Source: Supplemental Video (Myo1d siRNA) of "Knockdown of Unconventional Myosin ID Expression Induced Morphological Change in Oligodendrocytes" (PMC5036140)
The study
The authors culture oligodendrocytes, the myelin-forming cells of the central nervous system, from Wistar rats. They examine when and where the motor protein myosin ID (Myo1d) is present and use siRNA to lower its expression and test its function.

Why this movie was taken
It follows live cells after siRNA treatment. Cells kept 3 days in differentiation medium were transfected with siRNA against Myo1d; the paper also describes control-siRNA cells, which are not in this file. Three hours after transfection the cells were loaded with calcein AM (green), a dye that fills the body and processes of living cells. Single panel, confocal microscopy, one image per hour; the printed clock runs from 4 to 12 hr after transfection. The file has many more frames than hourly images, so repeated or blended frames between time points are likely. No scale bar; fields used for counting were 3.969 × 10^5 µm², but it is unsure whether this view is one whole field.

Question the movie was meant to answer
What happens to the shape of oligodendrocytes and their processes, if anything, in the hours after Myo1d siRNA transfection, and when?

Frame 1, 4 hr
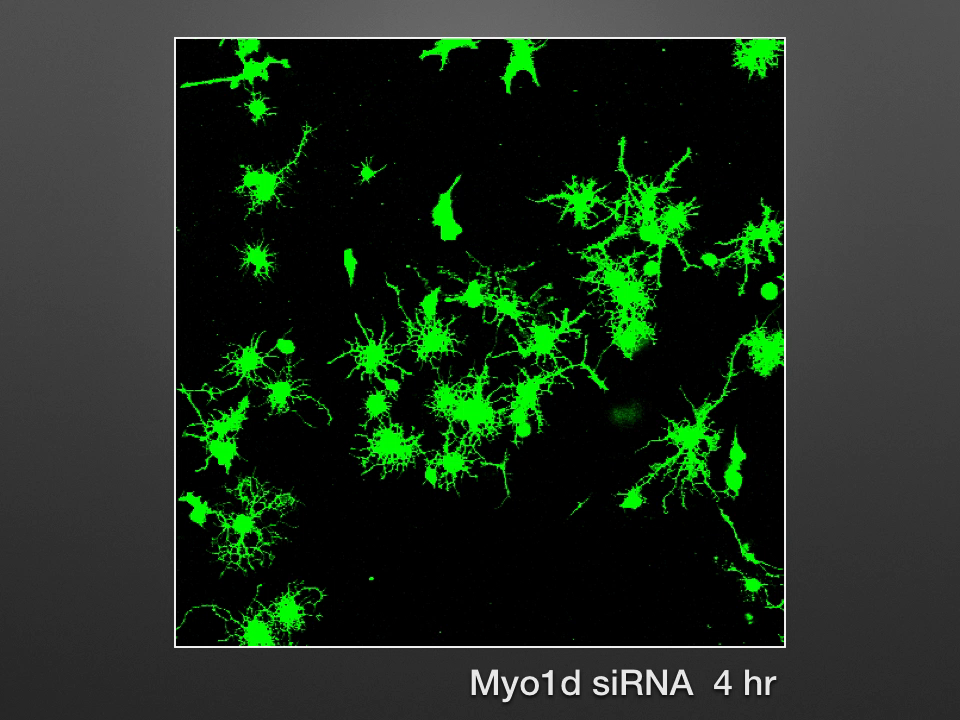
These are rat oligodendrocytes three days into differentiation, when a cell that would wrap axons in the brain instead spreads its myelin-forming machinery over the dish as a branching arbor. Most cells have reached that stage: multiple processes radiate from each soma and divide repeatedly, and one cell near the lower left has joined its branches into a lacy, net-like disc. Others are simpler, including small short-spined cells and smooth spindle or polygonal ones, probably less mature cells or another glial type.

In such arbors, microtubules generally support the main branches and serve as transport tracks, while actin shapes the fine twigs and growing edges. Myo1d, a single-headed class I myosin, binds actin through its motor and membrane through its tail, so it could link the two or help carry membrane cargo. The experiment asks whether the arbor needs it.

Calcein is retained only where esterases work and the membrane is intact, so the filled, largely continuous processes show living cells with connected cytoplasm. A few rounded, process-free cells are already present, so rounding later cannot automatically be blamed on knockdown. At 4 hr, siRNA may have begun cutting the mRNA, but existing Myo1d protein probably persists; this is effectively the starting state.

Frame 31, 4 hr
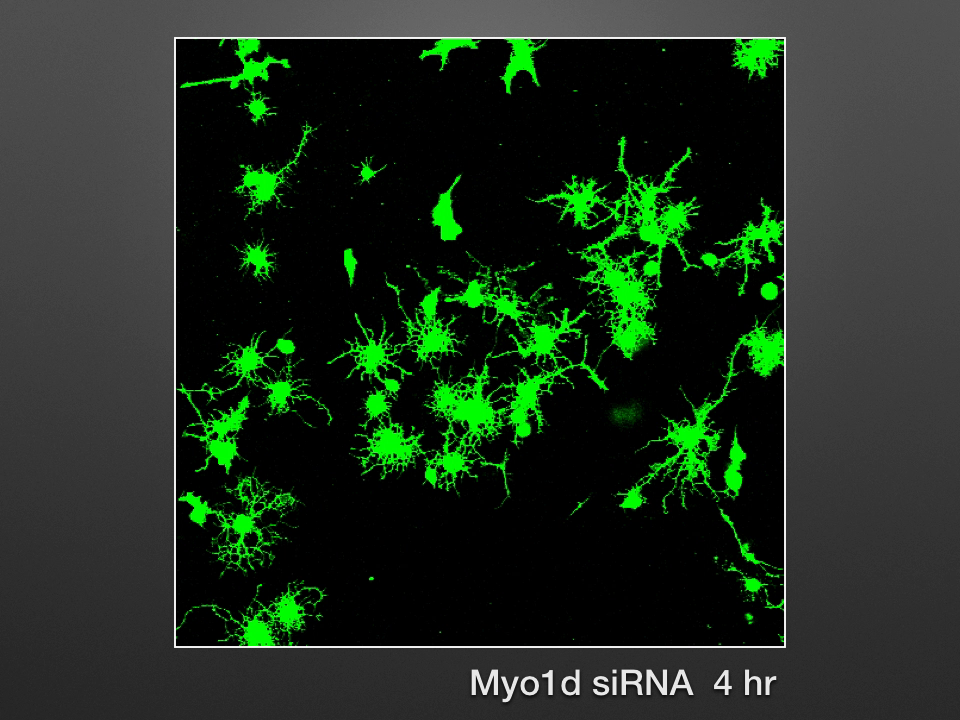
The oligodendrocytes show no change: every arbor, twig and rounded cell is identical and the clock still reads 4 hr, so this is almost certainly the same hourly image held on screen. No biological time has passed, and the stillness can't be taken as evidence that the processes are stable or that losing Myo1d has no effect. In living oligodendrocytes, actin-rich process tips usually remodel within minutes, so even healthy arbors would be expected to differ somewhat by the next real time point. The useful comparison will be whether the cells only rearrange their fine twigs or lose branches overall.

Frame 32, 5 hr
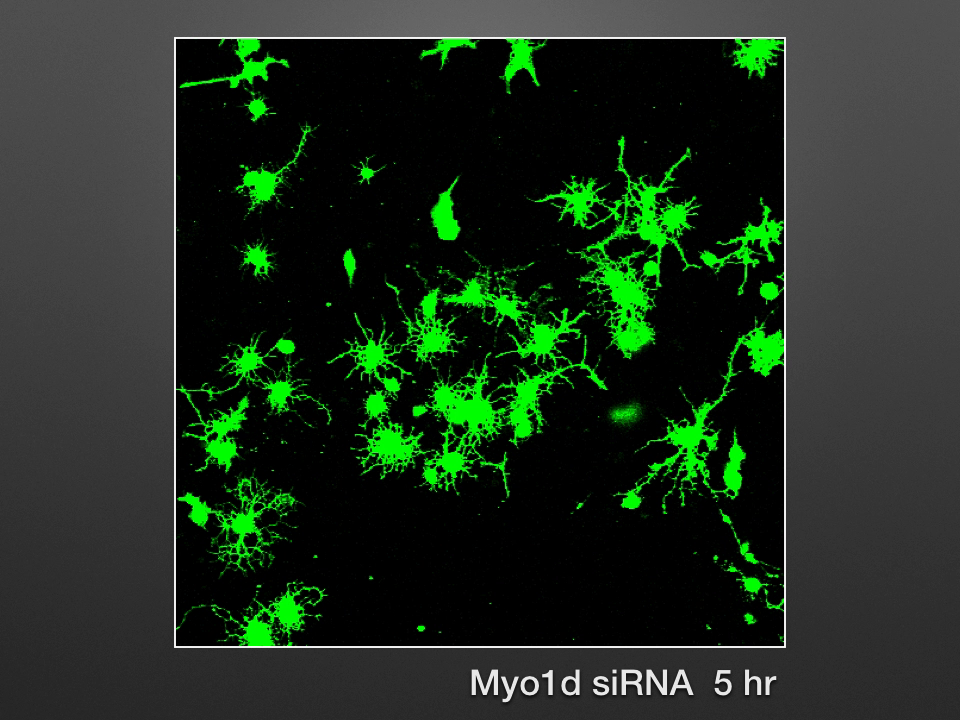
The oligodendrocytes keep nearly all of their arbors through this first real hour, and only a few of the thinnest links fail. The long process running down from the large branched cell already carried swellings; they are now a little rounder and the cytoplasm between them narrower, but most of its length is still filled and continuous. Elsewhere, a fine strand that bridged the dense right-hand cluster to its neighbour has parted, and a short isolated process near the large cell has drawn up into a bead with a short tail. The primary branches and the lacy disc cell hold their shape. The fine-process area falls by only about 8%, so this is local loss rather than general collapse.

Rounding of the swellings suggests that cytoplasm is pooling as the process between them narrows, perhaps through weakened cytoskeletal or membrane support. At two hours after dye loading, siRNA has probably removed little Myo1d protein. In the paper's control-siRNA movie, fine processes do not decline over the same hour, but that is another field, and losses this small could still be normal turnover.

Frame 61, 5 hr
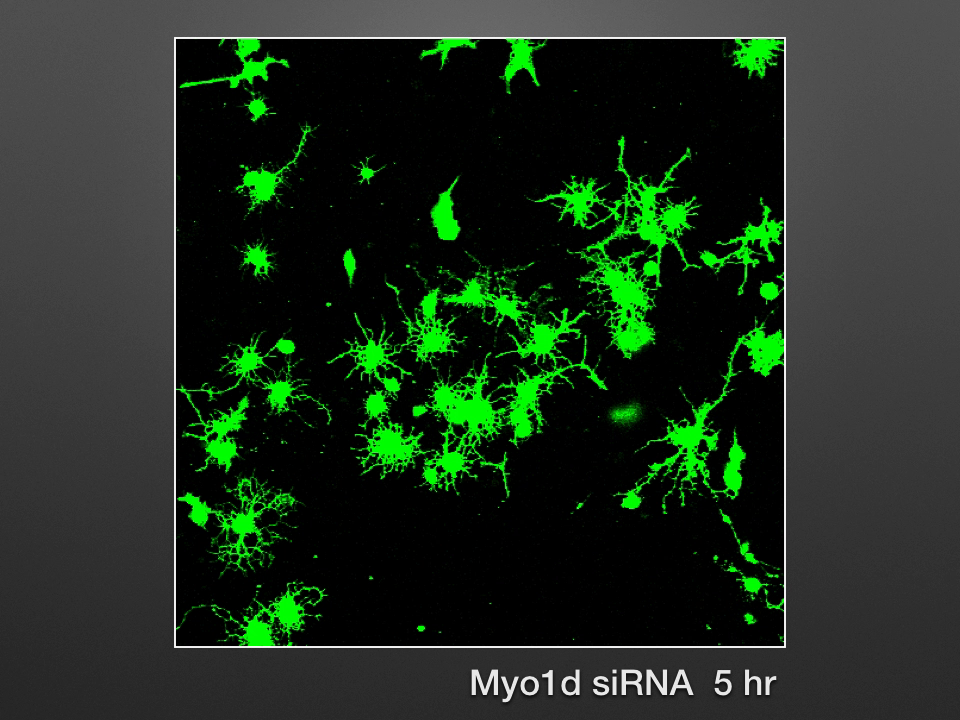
The oligodendrocytes have not changed: the swollen but still joined process below the large branched cell, the lacy disc cell and the rounded cells are all exactly as they were, and the clock still reads 5 hr. This is the same hourly image held on screen, so the stillness says nothing about whether the distal losses have stopped or are continuing.

That process remains the most useful one to follow. Because its swellings are still linked by cytoplasm, the next hourly image could show it refilling, being drawn back toward the soma, or breaking; if it breaks, the separated pieces would probably round up. Sampling once an hour will not show which segment fails first.

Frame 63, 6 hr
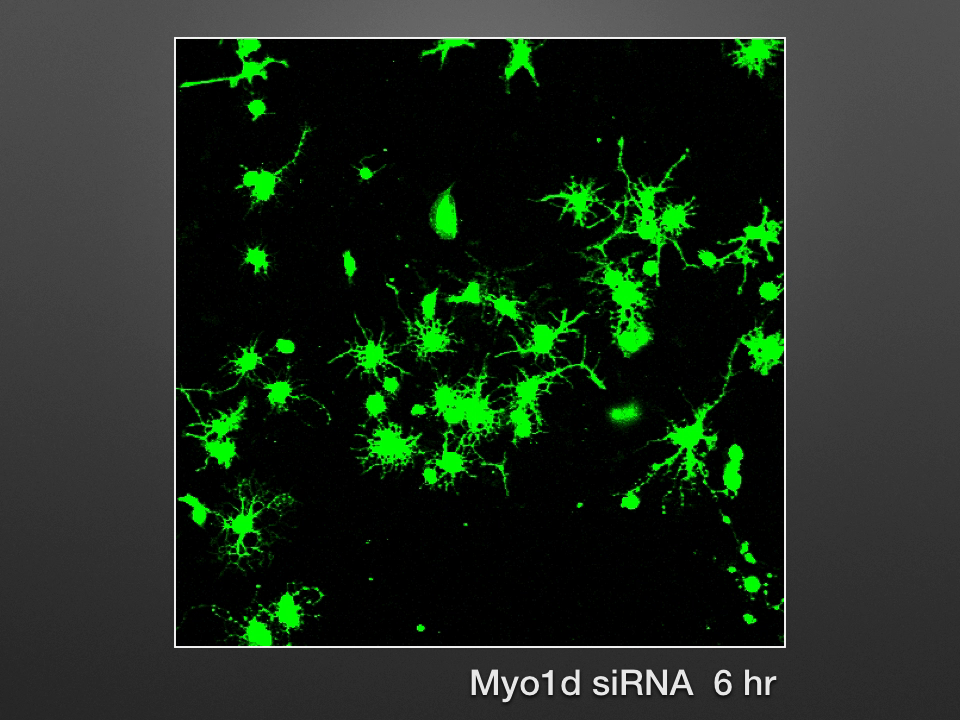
The loss of fine processes has spread from a few scattered sites to many oligodendrocytes, while most somata and thick primary branches persist. About a quarter of the fine-process area disappears in this one hour. Of two small spiny cells on the left, one has become a nearly smooth ball and the other keeps shortened spines. The lacy disc cell keeps its main branches, but its outer net has become faint and broken; two cells at the bottom edge have lost most of their twigs, leaving beads. The large cell's distal branches are now beaded, and its long process has broken along its path: the links between its swellings are faint or gone while the swellings stay in place, favouring fragmentation over retraction.

Bright beads beside fading links suggest that cytoplasm is pooling as actin-rich twigs fail, although dye leakage or bleaching could hide the thinnest links. Reduced Myo1d might weaken membrane–actin attachment or delivery to the twigs. The smooth spindle cell beside the large cell has also lost its pointed end and become lobed, so not only branched cells are affected. In the paper's control-siRNA movie the arbors stay full at this hour, so transfection, dye and light alone are an unlikely explanation, though only one field of each can be compared.

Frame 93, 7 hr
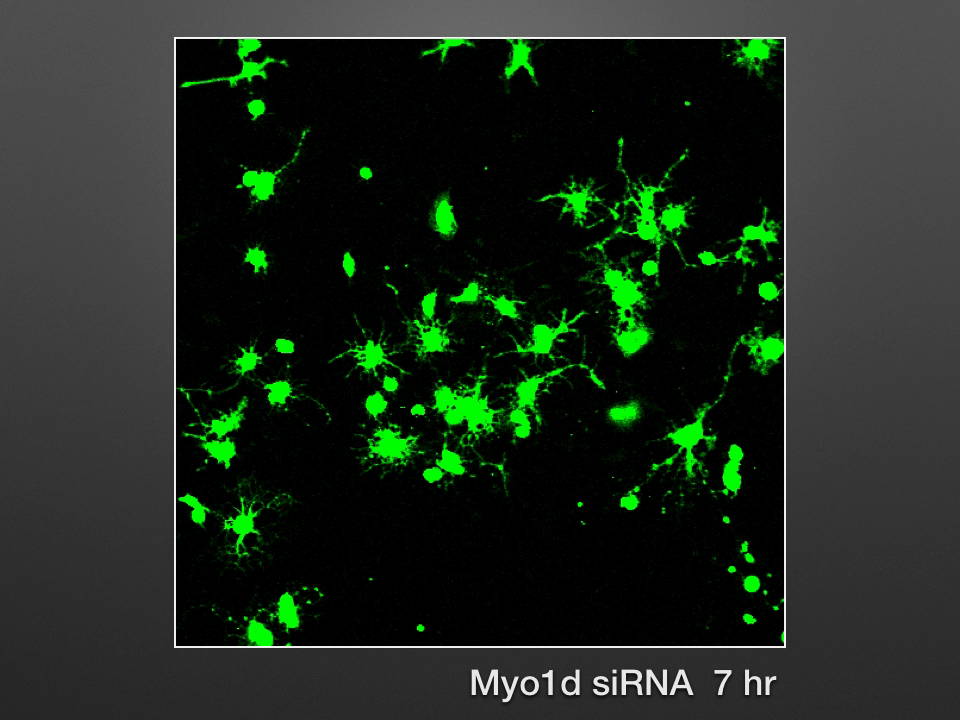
The oligodendrocytes are now losing whole secondary branches as well as terminal twigs, and some have lost nearly their entire arbor. A branched cell at the base of the central cluster has become a smooth lump with few processes, and a small cell in the upper left has gone from a few thin processes to a bare ball. The large cell at lower right keeps a shortened set of main branches, while its former long process survives only as separate spheres.

The somata stay filled with calcein, so their membranes are probably still intact: the arbor is failing ahead of the cell body. Thick primary processes, probably the best supported by microtubules, last longest, which fits weakness beginning in the actin-rich periphery. The lacy disc cell's net has faded further, but bleaching could exaggerate that because saturated somata would hide dimming. The polygonal cell has also lost its tip and contracted, so the failure is not confined to branched oligodendrocytes. Control-siRNA cells in the paper's other movie still have nearly all their fine processes at 7 hr, which argues against stress common to both treatments, while an off-target effect of this siRNA remains possible.

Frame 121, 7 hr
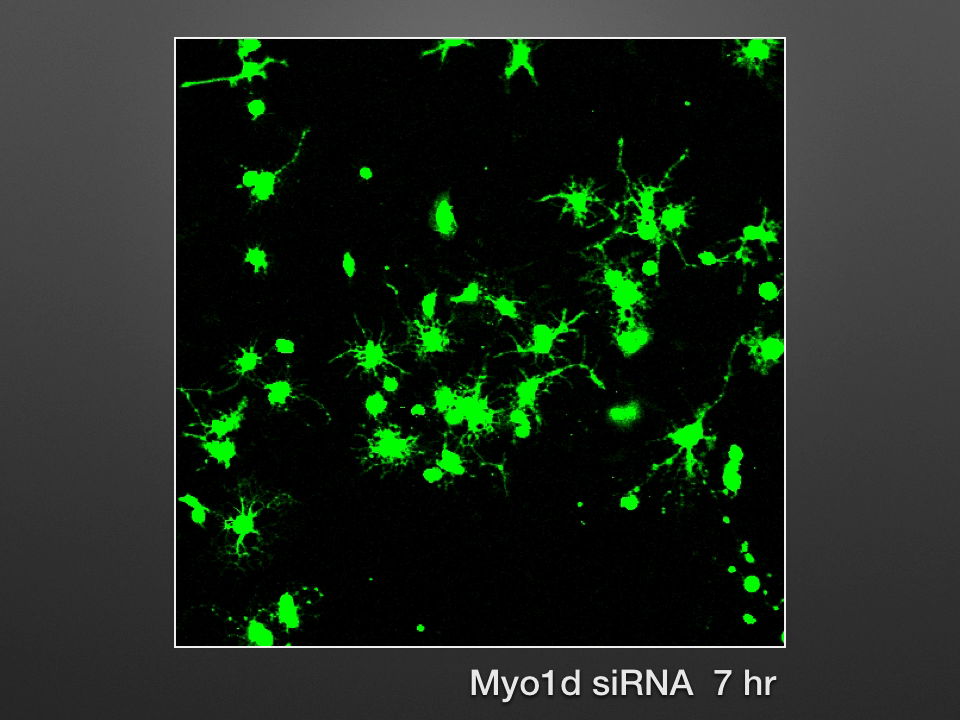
The oligodendrocytes have not changed: the same arbors, beads and bare somata are present and the clock still reads 7 hr. This is the held hourly image, so it can't tell us whether branch loss has paused or is continuing.

The large cell at lower right does qualify my earlier point that thick processes last longest. It still has a long, thin, beaded process reaching up to its neighbour at the right edge, while its opposite long process is already separate spheres. Thinness alone therefore does not decide which branch fails. The surviving one may still have continuous microtubules, or may be steadied by contact with the neighbour; calcein shows only cytoplasm, so neither can be confirmed. If the same failure is under way there, the next real hour should bring rounder beads and wider gaps, whereas withdrawal into the soma would point to retraction instead.

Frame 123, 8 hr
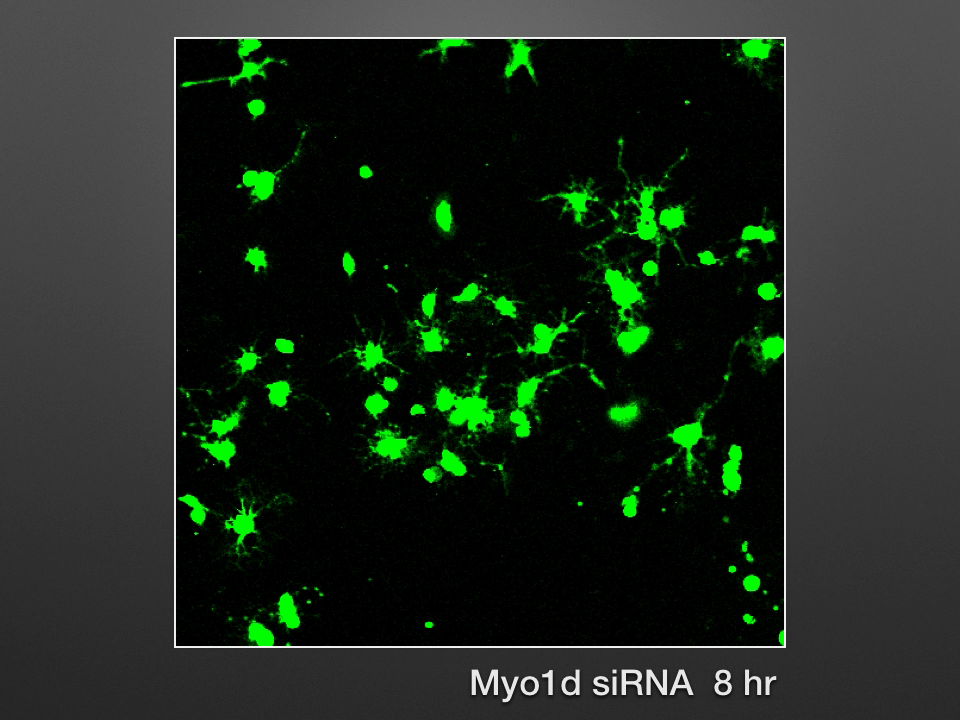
The oligodendrocytes continue to lose their arbors, and more of them are being reduced to smooth somata, some with rounded bulges. The branched cell at the right edge, beside the upper-right group, has lost most of its upward and downward branches, leaving an almost bare body and a detached-looking clump. The spiny cell below it has a compact soma with only a faint fringe, and cells in the central cluster have shed many short twigs. A small round body beyond the large cell's lower-left branch has put out a second, equally bright lobe, and a cell on the right of the central cluster has gained a ball-like swelling; both look like blebs, where membrane bulges away from the actin cortex.

The large cell's long process still reaches that fringed neighbour along the same path, but is thinner and dimmer with isolated beads. It is failing in place rather than being reeled in, which suggests local loss of support or cytoplasm; general calcein dimming may contribute. Contact has not fully protected it.

Most somata remain brightly filled, but one side of a small rounded cell below the cluster, bright throughout an hour ago, has become dim and mottled, perhaps local loss of dye. The upper-right group keeps several long branches, so timing differs between cells, possibly through uneven siRNA uptake, maturity or stress tolerance.

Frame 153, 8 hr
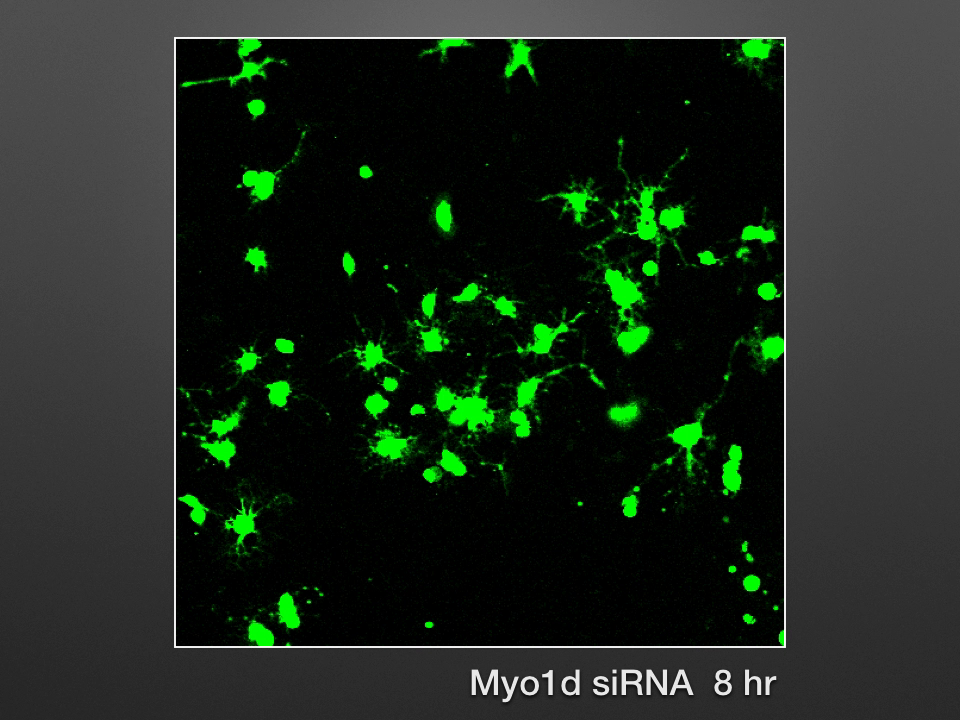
The oligodendrocytes have not changed: the same arbors, beads and bare somata are present and the clock still reads 8 hr. This is the held hourly image, so it says nothing about the pace of branch loss.

The small rounded cell below the central cluster is informative because only part of it is dim. Calcein diffuses freely through open cytoplasm, so a leaking membrane should dim a single cell fairly evenly. The dim side occupies part of an outline that was filled with dye at 7 hr, and the bright part has shrunk by about two fifths. It is therefore more likely a bleb that sealed off and then leaked, or one of two touching small cells dying, than a portion that was always out of focus. If the bright part also fades by the next real hour, cell death would become more plausible; if it stays filled, the damage is still mainly to the arbors.

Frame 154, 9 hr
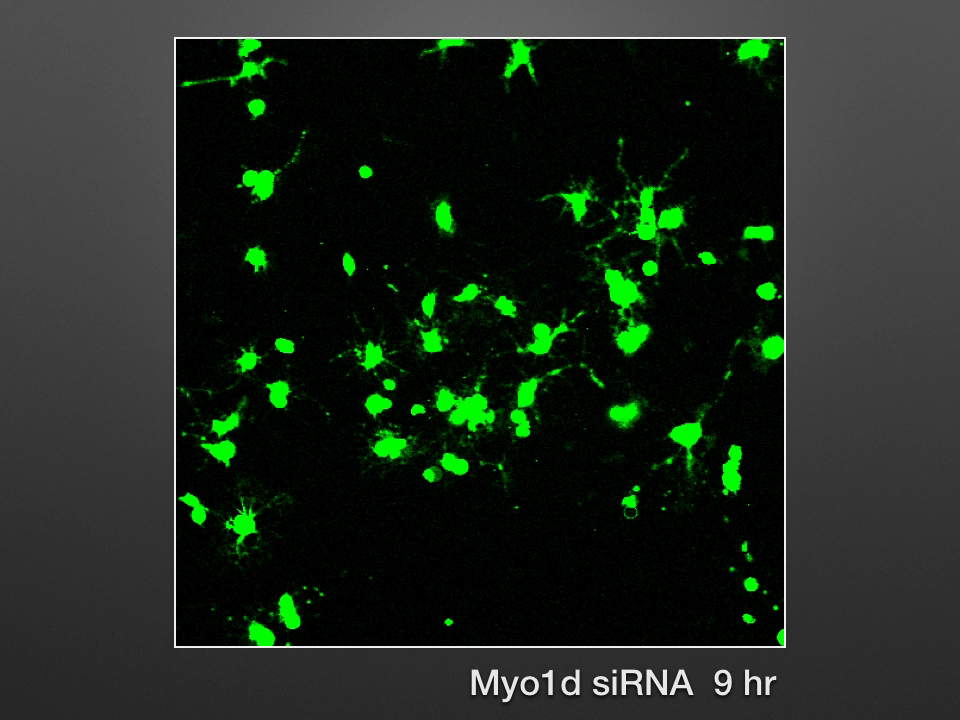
The oligodendrocytes are still losing processes, but more slowly than between 5 and 8 hr, probably because few vulnerable twigs remain: about a fifth of the starting fine-process area is left. At the right edge, the stripped cell has smoothed into a compact body and its detached-looking clump has almost gone. The large cell's long process has more gaps along its unchanged path, and its lower-left branch has shortened and broken up, which again favours fragmentation over withdrawal.

The clearest new event is in the small two-lobed body beyond that branch: its lower lobe, which bulged out only during the previous hour, has lost its calcein, leaving a thin hollow ring, while the upper lobe stays bright. The lobe was therefore probably a bleb that sealed off from the open cytoplasm and then leaked, although a large vacuole could look similar.

The bright part of the mottled cell below the cluster is somewhat smaller but still filled. With most other somata also filled, widespread membrane failure isn't evident. The lacy disc cell's soma is bright too, but only shortened inner parts of its main branches remain and its net is barely visible.

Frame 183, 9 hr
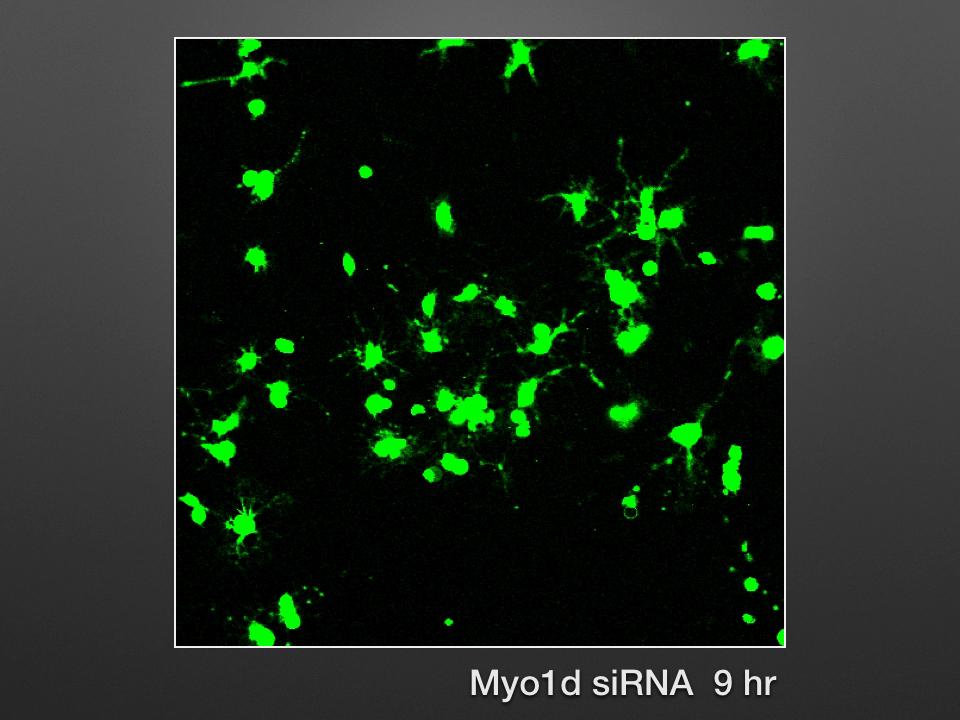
The oligodendrocytes have not changed: the same shortened arbors, beaded processes and bare somata are present and the clock still reads 9 hr. This is the held hourly image, so it cannot tell us whether the apparent slowing of branch loss continues.

The hollow lobe below the large cell has two live readings. If it is a bleb that sealed and leaked, soluble calcein should have gone, and the thin rim would be dye trapped in residual membrane or bound to protein. If instead a large vacuole has filled the lobe, the rim would be a shell of living cytoplasm still joined to its bright neighbour. The rapid sequence, from a filled bulge to a ring within an hour, fits either. If the rim steadily fades in the next real hours, a leaked bleb becomes likelier; if it stays as bright, vacuolation does.

